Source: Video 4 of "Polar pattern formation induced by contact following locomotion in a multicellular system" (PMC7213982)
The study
The authors use KI cells, a mutant strain of the social amoeba Dictyostelium discoideum that lacks all chemotactic activity and does not aggregate when starved. They film starved cells on non-nutrient agar, track them, and combine this with genetics and simulation to study how cell-cell interactions relate to the movement of the population.

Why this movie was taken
It shows KI cells in a low-density region of the population, where individual cells can be seen. By the methods for microscopic observation, cells are starved on agar for about 16 h, then a piece of agar is placed upside down on glass, so the cells lie between agar and glass. The image is a single grey panel, apparently phase contrast with a 20x objective; no fluorescent marker is shown. The caption gives one image every 15 s for 2 h; the file's frame count does not match this exactly, and no clock is printed. Scale bar 100 µm.

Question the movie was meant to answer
How do KI cells move at low density, and how do they behave when they meet?

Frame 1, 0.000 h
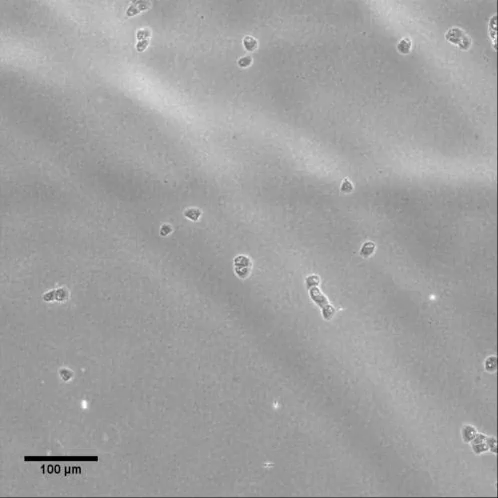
Starved Dictyostelium amoebae are crawling cells that normally push out an actin-rich front, contract the rear with myosin II, and find each other by chemotaxis toward cAMP, which they relay from cell to cell and follow into head-to-tail streams. KI cells lack that chemotactic guidance, so any coordination between neighbours has to come from something else, most obviously physical contact. In wild-type cells, starvation also brings on surface adhesion proteins, including TgrB1 and TgrC1, which bind between cells; KI cells may use similar molecules here, but phase contrast cannot show them. At low density, each encounter can be followed individually, to see whether cells that touch separate, stick or travel together.

The population is sparse and unaggregated after about 16 h of starvation, yet many of its cells are already in contact. Several sit alone, about 20 µm across, some wedge-shaped or pointed as if polarised, while others press together in pairs with a distinct boundary between them. Three cells form an end-to-end chain near the centre, and a small cluster lies at the edge of the field. These contacts could come from collisions or, for some pairs, from recent division. One frame cannot show which cells are moving, or which end leads.

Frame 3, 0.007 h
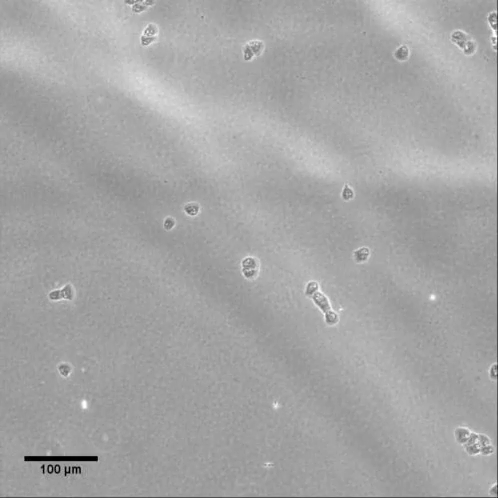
Both single cells and joined cells are crawling actively, and movement now reveals which end leads. Lone cells shift about 7-12 µm in different directions, so nothing here suggests a shared cue. One triangular cell travels with its point behind, which identifies the point as its tail, probably the myosin II-contracted rear.

The joined cells move without coming apart. The three-cell chain advances along its own axis, while the tight central pair moves side by side, parallel to its boundary. In the pair nearer the left edge, the leading cell fans out broadly ahead of a narrow follower, as expected if actin assembly is concentrated at the free front and the follower keeps its contact with the leader's rear.

One new contact forms: near the upper edge, the lower of two neighbours reaches its partner, then comes to lie pressed against its flank. This shows that collision alone can create pairs, though whether adhesion will hold this one is not yet clear.

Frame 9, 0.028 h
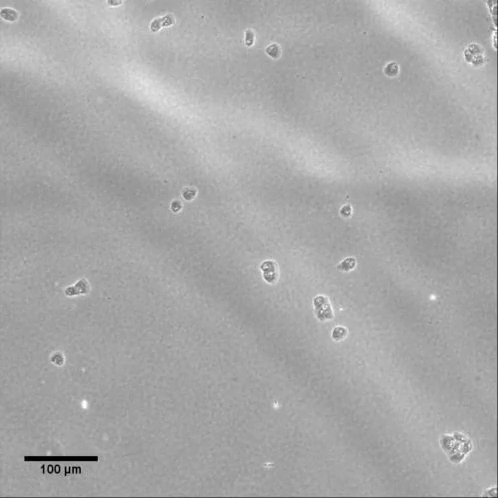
Contact between these cells is proving reversible. The pair that formed by collision near the upper edge comes apart within about a minute: its cells pull in opposite directions, stretch their junction to a thin link, then separate. So touching alone does not commit KI cells to staying together.

The three-cell chain also breaks. Its leading cell draws out the link behind it and crawls free, while the two followers shorten into a compact side-by-side pair. The leader's traction probably exceeded what that small end-to-end contact could bear, with the follower's tension then relaxing.

Other contacts hold. The leader-follower pair and the side-by-side pair each travel roughly 25 µm in a similar direction, intact, so partners that push the same way may load their junction less. The cluster near the lower corner moves as a unit while its cells repack, implying adhesions that can slide or renew. Lone cells still head in different directions, and the triangular one keeps its tail behind.

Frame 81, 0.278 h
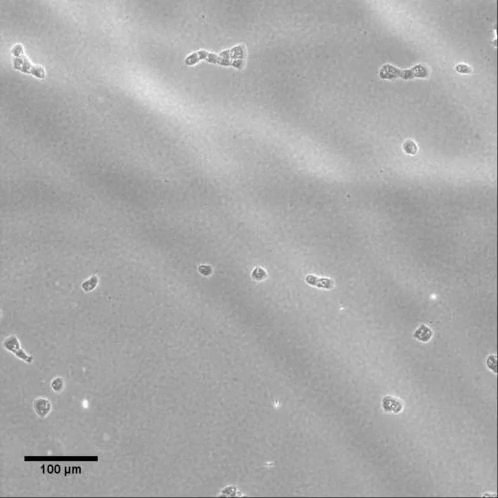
Pairs and small groups are now moving as trains, so without chemotaxis, contact can hold a shared direction over distance. The leader-follower pair from near the left edge crosses some 330 µm to mid-field intact and in the same order, its leader still broad and its follower narrow. This fits contact following, in which a follower keeps its front against the rear of the cell ahead.

The two central pairs collide and also take in two lone cells, including the triangular one, so a train can be assembled from units that arrived on different courses. The compact group lines up within minutes behind a broad front and travels about 180 µm. Its rear end then stretches to a thin neck and breaks off, staying almost in place as a rounded body while the rest head out of the field. Tension probably exceeds adhesion there.

A group from the upper edge, cells from the left and a pair from within the field also merge, unfold into a long chain, and divide into two groups that part in opposite directions. Alignment is therefore local: cells agree with those they touch, while the population shows no common heading. Lone cells keep crawling, so contact appears to redirect motility rather than start it.

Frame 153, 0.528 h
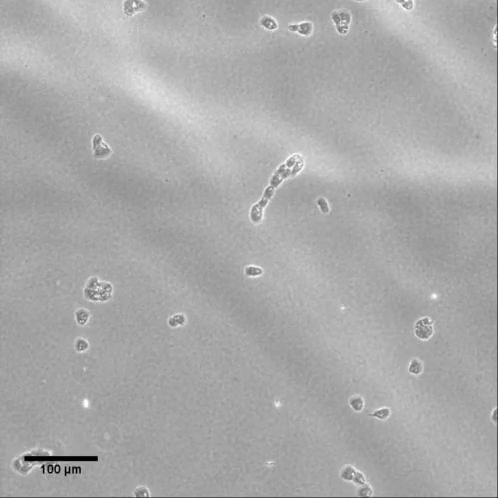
A contact-linked train can change heading and carry its followers round the turn, as expected if each cell steers by the one ahead. The upper chain first crawls across the field behind its broad front, which begins to swing before any contact with an approaching lone cell. That cell then meets the chain's flank, stays attached and is taken up near the rear, so joining it probably did not cause the turn. The chain completes a swing of more than a right angle behind a spread leading end. Its middle stretches to single-cell width without breaking, so these junctions bear the leader's traction better than the ones that failed earlier.

Contact does not always yield travel. The rounded body dropped by the earlier train, probably two tightly pressed cells, had hardly moved on its own. A pair reaches it, then the long-lived leader-follower pair, and all compact; three cells crawl off singly in different directions and a rounded cluster stays in place. The leader-follower bond thus ends in a collision. Members pushing in conflicting directions could hold the cluster still, or its core may simply be weakly motile. By contrast, a broad-fronted group from the lower edge advances about 300 µm.

One lone cell keeps roughly the same course for some 170-190 µm at about 19 µm/min, so persistence itself needs no neighbour.

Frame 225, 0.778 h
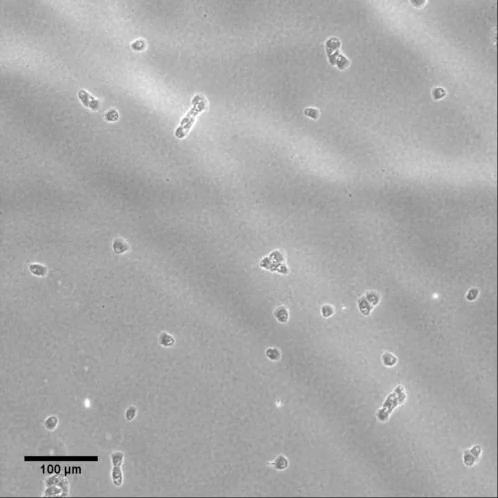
The long chain divides into two trains that each keep migrating, so leadership depends on position and can pass to another cell. The thin middle seen earlier gives way within about 75 s, so those junctions withstood the leader's traction only for a while. The detached front section continues away. In the rear section, the end left free by the break broadens and leads, probably because contact no longer holds back or orients its front.

Leadership then passes again. The new leader draws out a neck and breaks off sideways, the next cells spread a broad front at about a right angle to the old course, and an elongated cell or close pair arriving from below attaches at the rear. The train follows this new front with its followers in tow.

A leader-follower pair travels roughly 265 µm in 12.5 min, about 21 µm/min and close to the lone cell's earlier speed. Contact therefore seems to set direction more than speed. The pair then packs into a compact triangular clump, probably after meeting another pair.

Jams also resolve. A lone cell joins the stalled rounded cluster right of centre; within minutes the mass splays into four cells that pull apart as two singles and a pair, as expected if opposing traction loads its contacts. Headings across the population remain mixed.

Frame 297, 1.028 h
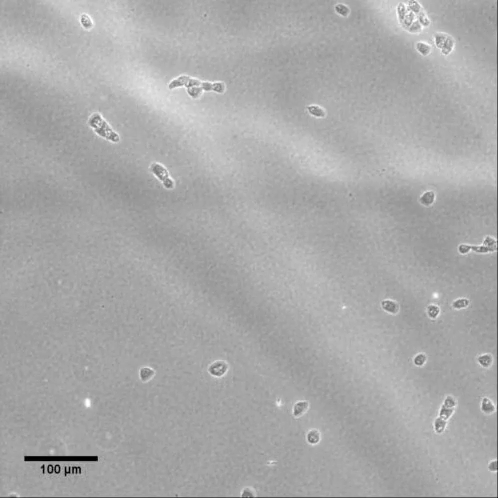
A contact-linked group now travels or stalls depending on whether its cells share one heading. The train near the upper left compacts, probably after splitting into two clumps. These clumps approach each other and fuse, but the merged group moves only about 40 µm net in 15 min. It bends, then extends arms in several directions on thin necks, as expected if several cells lead at once and their traction cancels.

Nearby, a lone cell crawls up to a pair, joins its near end, and within minutes the new train heads off with that end in front. The lone cell has probably reversed, its polarity reset by head-on contact. The train covers about 200 µm at 27 µm/min, faster than earlier trains, but a lone cell behind it keeps pace, so contact still need not raise speed. The train's tail then thins and probably breaks off, leaving its last cell paired with the cell behind.

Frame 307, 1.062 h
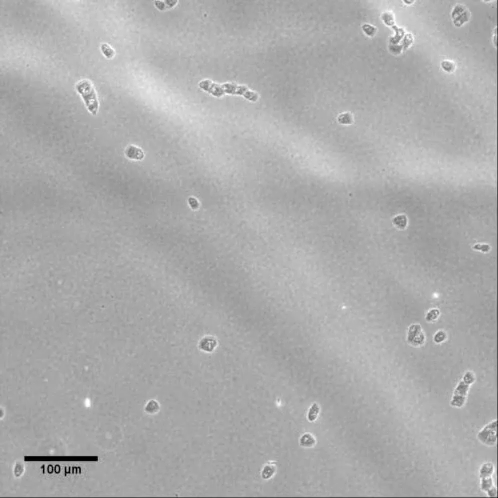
Motility resumes in the stalled branched group as its cells line up. Its side arm folds into a single file of about five cells, which advances some 40-45 µm in 2 min, as far as it moved in the previous 15. This supports the idea that opposing traction, not weak motility, caused the stall. A nearby lone cell covers about the same distance.

Collisions have different outcomes. Right of centre, two cells converging nearly head-on press flank to flank, then move together across their line of approach, so contact has probably reoriented both fronts. Lower down, two other cells meet and compact, then stretch their junction and part within about a minute and a half.

The pair left behind by the train also splits: its link thins, snaps, and the partners crawl apart in opposite directions. At the right edge, by contrast, a dropped tail cell keeps its group's heading, so the shared direction can briefly outlast contact, probably through the cell's own polarity.

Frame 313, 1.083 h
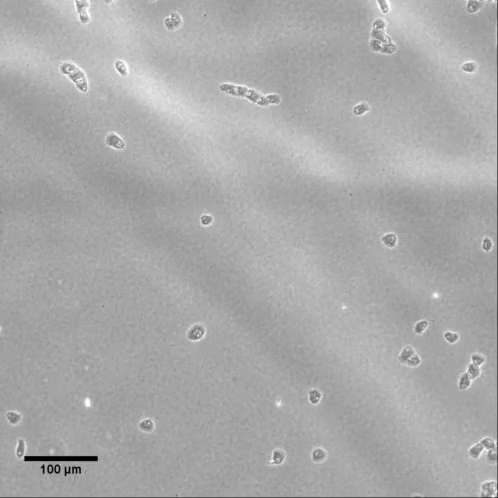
The branched group near the top exchanges members while it sheds its conflict. The upper cell, already on a thin neck, pulls free and crawls out of the field. Meanwhile, a lone neighbour reaches the group and joins where that cell had been, and the thin arms shorten into a more compact cluster. Losing a cell that pulled outward probably relieved some opposing traction, though the cluster has yet to set off.

The five-cell file keeps its order and advances about 30 µm in 75 s (roughly 24 µm/min), so its alignment has lasted. Three cells lower down also travel in file, but their junctions narrow to waists, probably under the leader's pull. Near the lower right edge, a broad group opens gaps between its members while staying linked.

On the left, a group and a lone cell pass about 45-65 µm apart in opposite directions without either turning. This fits steering by contact rather than at a distance.

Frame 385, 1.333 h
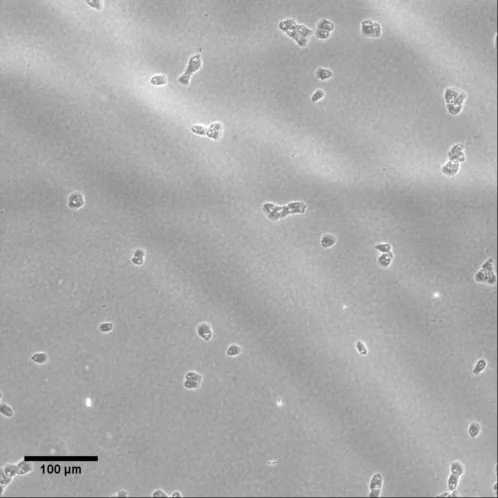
The five-cell file turns nearly all the way round, but only after losing its last cell, so a train's heading can be rewritten along with its shape and membership. It first advances at roughly 23-25 µm/min with its rear cell on a thin neck. Its front then splits into two lobes, the neck snaps, and the freed rear cell crawls off on its own, away from the train. The remaining cells compact and slow, to about 15 µm/min, as their course bends. The group uncurls through a C and extends back the opposite way at about 19 µm/min. Probably one flank cell became the new leader and the others followed its rear; contact signals rather than traction alone could also explain this.

On the left, trains and nearby cells collide into a large cluster, which within a few minutes gives two groups leaving on diverging paths, so merging need not produce lasting agreement. At the right edge another cluster splits into pairs and small groups, again reversibly.

A lone cell apparently holds its course for about 190 µm at close to 20 µm/min, supporting the view that contact mainly changes direction, not speed.

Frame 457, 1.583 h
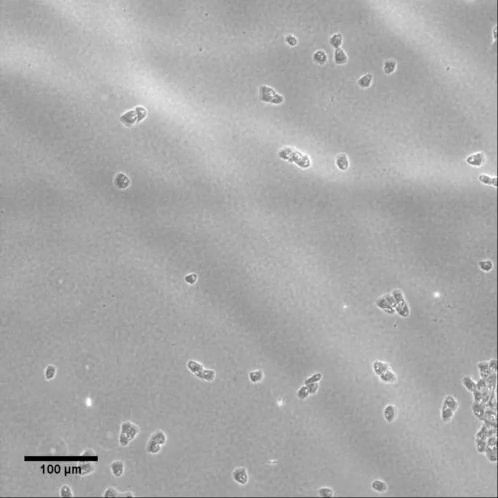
Contact-linked groups are now being assembled and dismantled at the same time. The largest assembly so far enters at the lower right edge: about 20 visible cells, side by side and end to end. Within 2.5 min its upper limit advances some 65 µm, so many joined cells can still move on. Whether it formed by successive collisions or arrived already assembled is hidden outside the field.

Nearby, a compact cluster of about four cells unfolds, meets neighbours and stretches its end cells onto thin necks. It then breaks: the larger part crawls off at roughly 25 µm/min, and the end pair leaves the opposite way, as expected when leaders at both ends load the junction between them.

The former five-cell file shows the same conflict. It compacts, turns toward the lower edge, then opens into a V with a leading cell on each arm. Its apex thins and parts, leaving a file of two or three cells and a pair. The file curves on toward the lower edge, covering about 150 µm in 7 min (21 µm/min), so a train can be halved by rival fronts without losing motility. Lone cells hold straight courses at about 19-23 µm/min, much the same speed.

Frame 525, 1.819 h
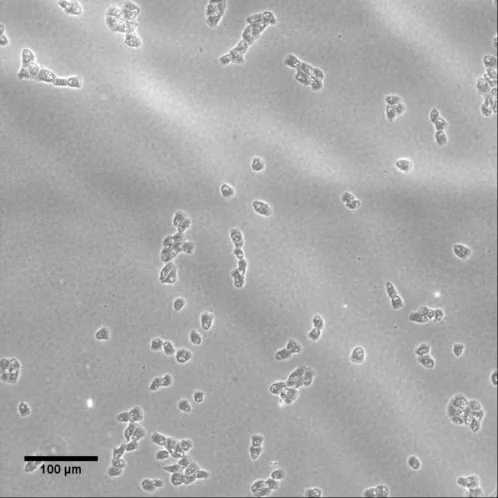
Contact-linked cells now enter faster than they leave, through the lower and upper edges, so visible cell numbers at least double. Starved cells divide little, so immigration is the likely cause. More encounters build more groups, but these keep remodelling rather than merging into one stream.

One compact group from the lower left shows competing leaders. It opens into a U, with two blunt arms ahead and a thin bridge behind, as expected if two fronts pull in parallel. The bridge then breaks and one arm's broad, fan-shaped leading cell crawls on alone. The rest compact, catch up, touch its rear and draw out behind it into a single file with narrow waists. The cell that broke away thus becomes the file's leader, which suggests that contact behind a moving cell is enough to recruit followers. A larger group beside it takes in a pair and spreads into three arms, yet keeps moving while veering sideways, so a branched shape need not mean a stall.

The assembly at the right edge advances some 180 µm in 7 min, thins into a chain, then passes largely out of view. Single cells still lie between the groups, so adhesion remains reversible.

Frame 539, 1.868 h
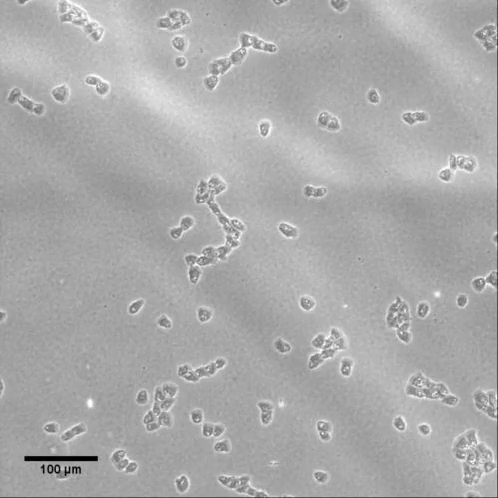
Contact-linked groups are now exchanging whole sections, so the stable unit appears to be the contact rule rather than the membership. Near the centre, a group of about nine cells reaches toward a neighbouring file with a thin side arm and attaches to its lower end. Its upper cluster meanwhile breaks away, then joins the file's upper end. A pair drops off, and two lone cells crawl up to the opposite end, where at least one stays attached. The result is one winding chain, assembled within about 3 min by cells arriving from different directions; no shared heading is evident yet.

Near the upper edge, a group splits: one pair leaves, while the rest join the neighbouring chain. At lower left, two groups touch through an elongated cell, then part, with that cell apparently staying in one of them. Right of centre, small groups fuse, but two single cells soon leave the largest cluster, so crowding has not made adhesion permanent.

A compact group at lower right lengthens and still travels about 20 µm/min.

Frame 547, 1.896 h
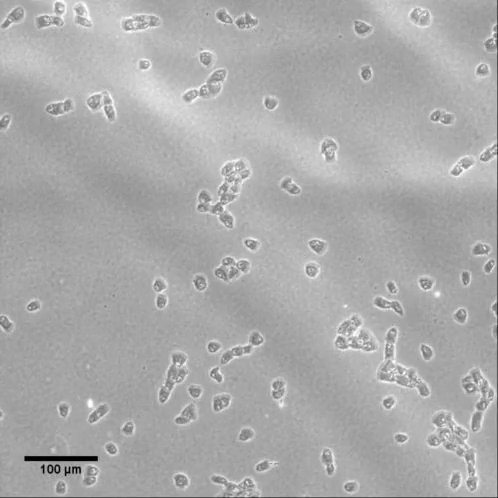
Recently assembled groups come apart within about 100 s and pass their cells to neighbours, so joining does not by itself give a chain a shared heading. The winding central chain breaks near its lower bend. Its lower cells round up into a small cluster, while the upper part shortens, drops an end cell and takes on the nearby pair at its side. Opposing traction probably parted the halves, though the forces cannot be seen.

Right of centre, a compact cluster first sheds one cell, then draws out into a narrow file and snaps. Its lower pair crawls on to join the broad group below, which itself advances at roughly 23 µm/min; the rest splits into a pair and a single cell. At lower right, the large assembly moves off with its rear drawn into a file. One elongated cell at its edge apparently transfers to the neighbouring chain, consistent with adhesions that form as readily as they fail.

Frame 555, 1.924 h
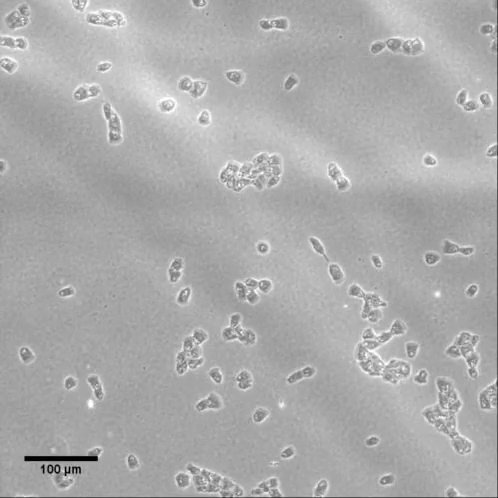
Contact between these cells now works as an exchange, with groups trading members end to end. Right of centre, the broad group unfolds into a zigzag and touches the group below, while the stretched pair above attaches to its upper end. Within about 15 s that winding chain breaks lower down, so the pair ends up in a small group with cells that had belonged to its neighbour. The lower remainder curls into a C and sheds a cell. The new attachment probably held while an older junction failed.

Above it, two lone cells show a whole encounter: they touch, compact, then draw apart in opposite directions, still tethered tail to tail by a thin thread. At upper right, by contrast, two lone cells and a compact cluster become a single file.

The central chain folds into a broad, compact mass and takes in a pair at its side, yet keeps advancing at roughly 20 µm/min, so gaining cells and losing the file shape need not stop a group. Near the upper edge, a compact group and a lone cell head the same way at roughly 29 and 33 µm/min, so joining still brings no speed advantage.

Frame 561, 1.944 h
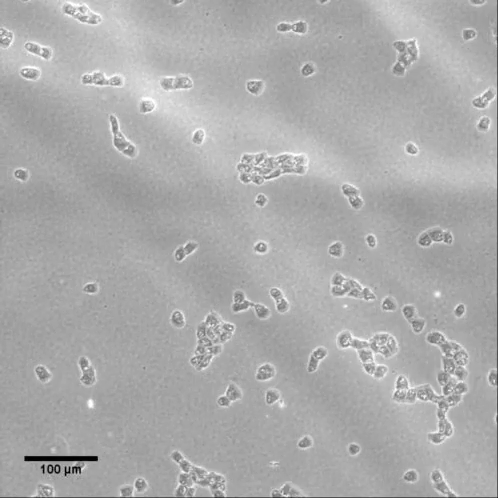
The contact network redistributes its cells again, while one large group keeps a heading through the turnover. The compact central mass lengthens and travels about 25-30 µm in 75 s (20-25 µm/min) behind a broad front. A cell pulls out sideways on a thin neck and drops off, probably because its own front disagreed with the shared heading.

At right, two groups join end to end into a long chain. The neighbouring C-shaped group first regains the cell at its lower end, then thins and snaps. Its lower section attaches to the chain's side, while its upper part rounds up. A cell from its upper end detaches and soon touches a lone neighbour.

The tethered pair fully parts: one cell becomes compact and single, the other joins the small group built earlier from the stretched pair and its neighbours, which later drops a cell from its opposite end. Separation thus leaves cells ready to adhere again. The upper-right file meanwhile folds into a branched cluster, so single file is not a stable state.

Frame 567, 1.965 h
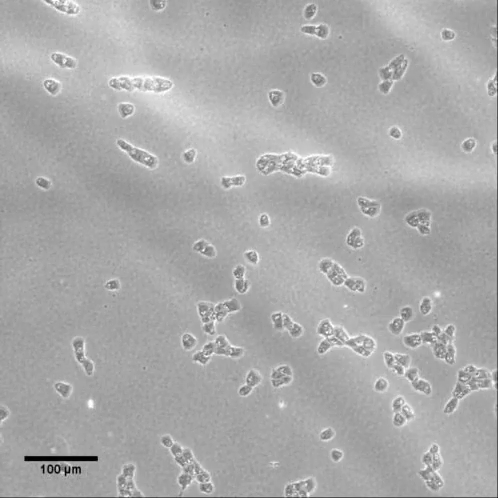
Contact partners now change within seconds, as if a junction lasts only while the cells' fronts do not pull against it. At right, a lone cell joins one end of a pair, and the cell at the other end crawls away within about 30 s. A cell released from a Y-shaped trio likewise soon joins a neighbouring pair.

The long right-hand chain breaks up: its side branch detaches and splits, its thinned tail breaks and passes a piece to the group below, and the remainder divides. The upper part of the former C-shaped group gains a pair at one end, then snaps at a thin neck nearer the other, so attachment and failure again occur together.

The central group keeps moving at roughly 25 µm/min, while a probable pair stretches from its rear, breaks off and creeps the opposite way, supporting opposing traction as the cause. At upper left, two trains meet head-on and press into one file, still shortening from both ends, so neither front has yet yielded.

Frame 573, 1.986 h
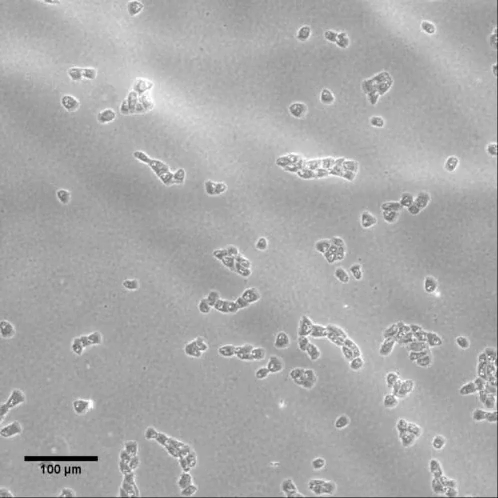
The head-on jam at upper left resolves sideways. The file shortens into a compact mass within about 50 s, then lengthens roughly across its original axis, narrow at one end and broad at the other. Its broad edge, several cells wide, already advances some 25 µm while the narrow end holds its place. Opposed fronts have probably been redirected rather than one train overpowering the other.

Single cells and pairs keep passing between groups. Right of centre, a small group stretches and sheds a cell, which crawls to the cluster below and joins it. That cluster has just lost its trailing pair, which then splits too. Left of these, a lone cell joins a pair, and the trio merges with another pair within a minute. A three-cell file drops its rear cell before its other two attach to the neighbouring arched chain.

Near the upper edge, a lone cell touches a pair, but their link stretches thin and breaks in under a minute. The large central group meanwhile still advances at about 25 µm/min, so a shared heading can outlast this turnover nearby.

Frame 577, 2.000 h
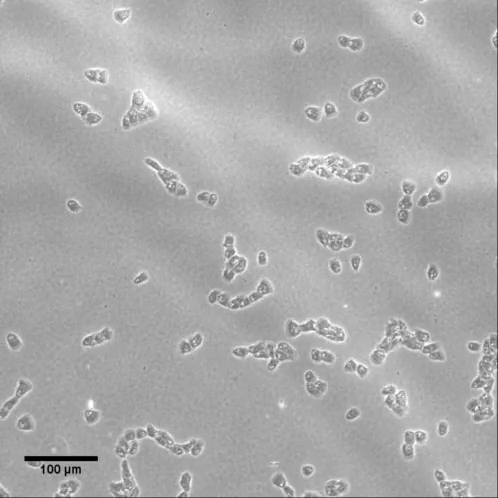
The redirected head-on group at upper left now sets off. It moves about 15 µm in 50 s, broad edge first and narrow end trailing, across the line on which its two trains met. This supports the reading that both fronts were turned rather than one overpowering the other.

The arched chain sheds a pair from each end: the one at its lower left is free within about 15 s, then the far end thins and snaps. Its free end cell, meanwhile, spreads broadly and pulls outward on a narrow neck, consistent with several fronts loading the junctions. Above and to its right, a branched group likewise parts at a thin neck into a trio and a pair.

Joining continues alongside. A three-cell file, a lone cell and a pair merge into one group; at lower left, two files join into an arch; and two lone cells near the left edge meet. The large central group still advances at roughly 23 µm/min, so its shared heading persists.

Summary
KI cells crawl persistently without chemotactic guidance and change direction when they touch. Sparse singles, pairs and one short chain at the start (0.000 h) showed no common heading. Contacts proved reversible within about a minute (0.028 h), yet by 0.278 h some pairs and groups travelled hundreds of micrometres as trains, probably with each follower's front kept against the cell ahead. Trains turned without breaking (0.528 h), and leadership passed to other cells when a break freed an end or a leader split off (0.778 h). Groups with conflicting fronts stalled (1.028 h), then moved again as their cells lined up (1.062 h); a five-cell file nearly reversed after shedding its rear cell (1.333 h), then split between rival fronts (1.583 h). From about 1.6 to 1.8 h, cells entering from outside at least doubled the visible number. Groups then swapped members within seconds to minutes, while one large central group kept a steady heading (1.924-2.000 h). Junctions often thinned before failing, suggesting that adhesion competes with traction. Actin, myosin and adhesion proteins were not visible.

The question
The movie answers this clearly for behaviour and only partly for mechanism. Most lone KI cells move actively at about 21 µm/min; those followable for 9 min typically ended some 180 µm away on fairly straight paths, in mixed directions. On meeting, they may part within a minute (0.028 h), turn and travel together (1.062 h), form leader-follower trains (0.278 and 0.778 h) or stall (1.028 h). Cells passing 45-65 µm apart did not turn (1.083 h), which favours contact over distant signals but is a single example. In earlier work, dispersed KI-5 cells also joined end to end and moved in tandem (PMC3725511). Adhesion proteins and forces remain untested, and crowding after about 1.8 h makes the last frames less truly low-density.

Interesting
First, single cells, two-cell-sized objects and larger groups share almost the same median speed (about 21 µm/min over 2.5-min windows), so contact may steer motility without boosting it. I am fairly sure for this field, although objects that merged or split were left out and stalled groups are therefore underrepresented; tracking individual cells inside groups would test it.

Second, two trains meeting head-on compacted, then left across their original axis (1.965-2.000 h). In a close-up of one KI collision from the same study, two cells met nearly head-on, one reversed, and they left as leader and follower. Contact may reset polarity rather than let the stronger side win. Confidence is low to moderate, from few collisions; colliding dense KI-5 bands also merge and part with some cells reversed and others not (PMC3725511). Staged collisions with a live F-actin or PIP3 reporter would show whether old fronts turn or new ones form.

Third, junctions usually narrow to necks before breaking, and separated cells rejoin readily; one breakaway leader was caught up by its group and led it again (by 1.819 h). Break-up may depend on opposing traction more than lost stickiness. I am fairly sure of the pattern, less of the cause; traction force microscopy, with tgrB1/tgrC1 or myosin II mutants in the KI background, could separate these.

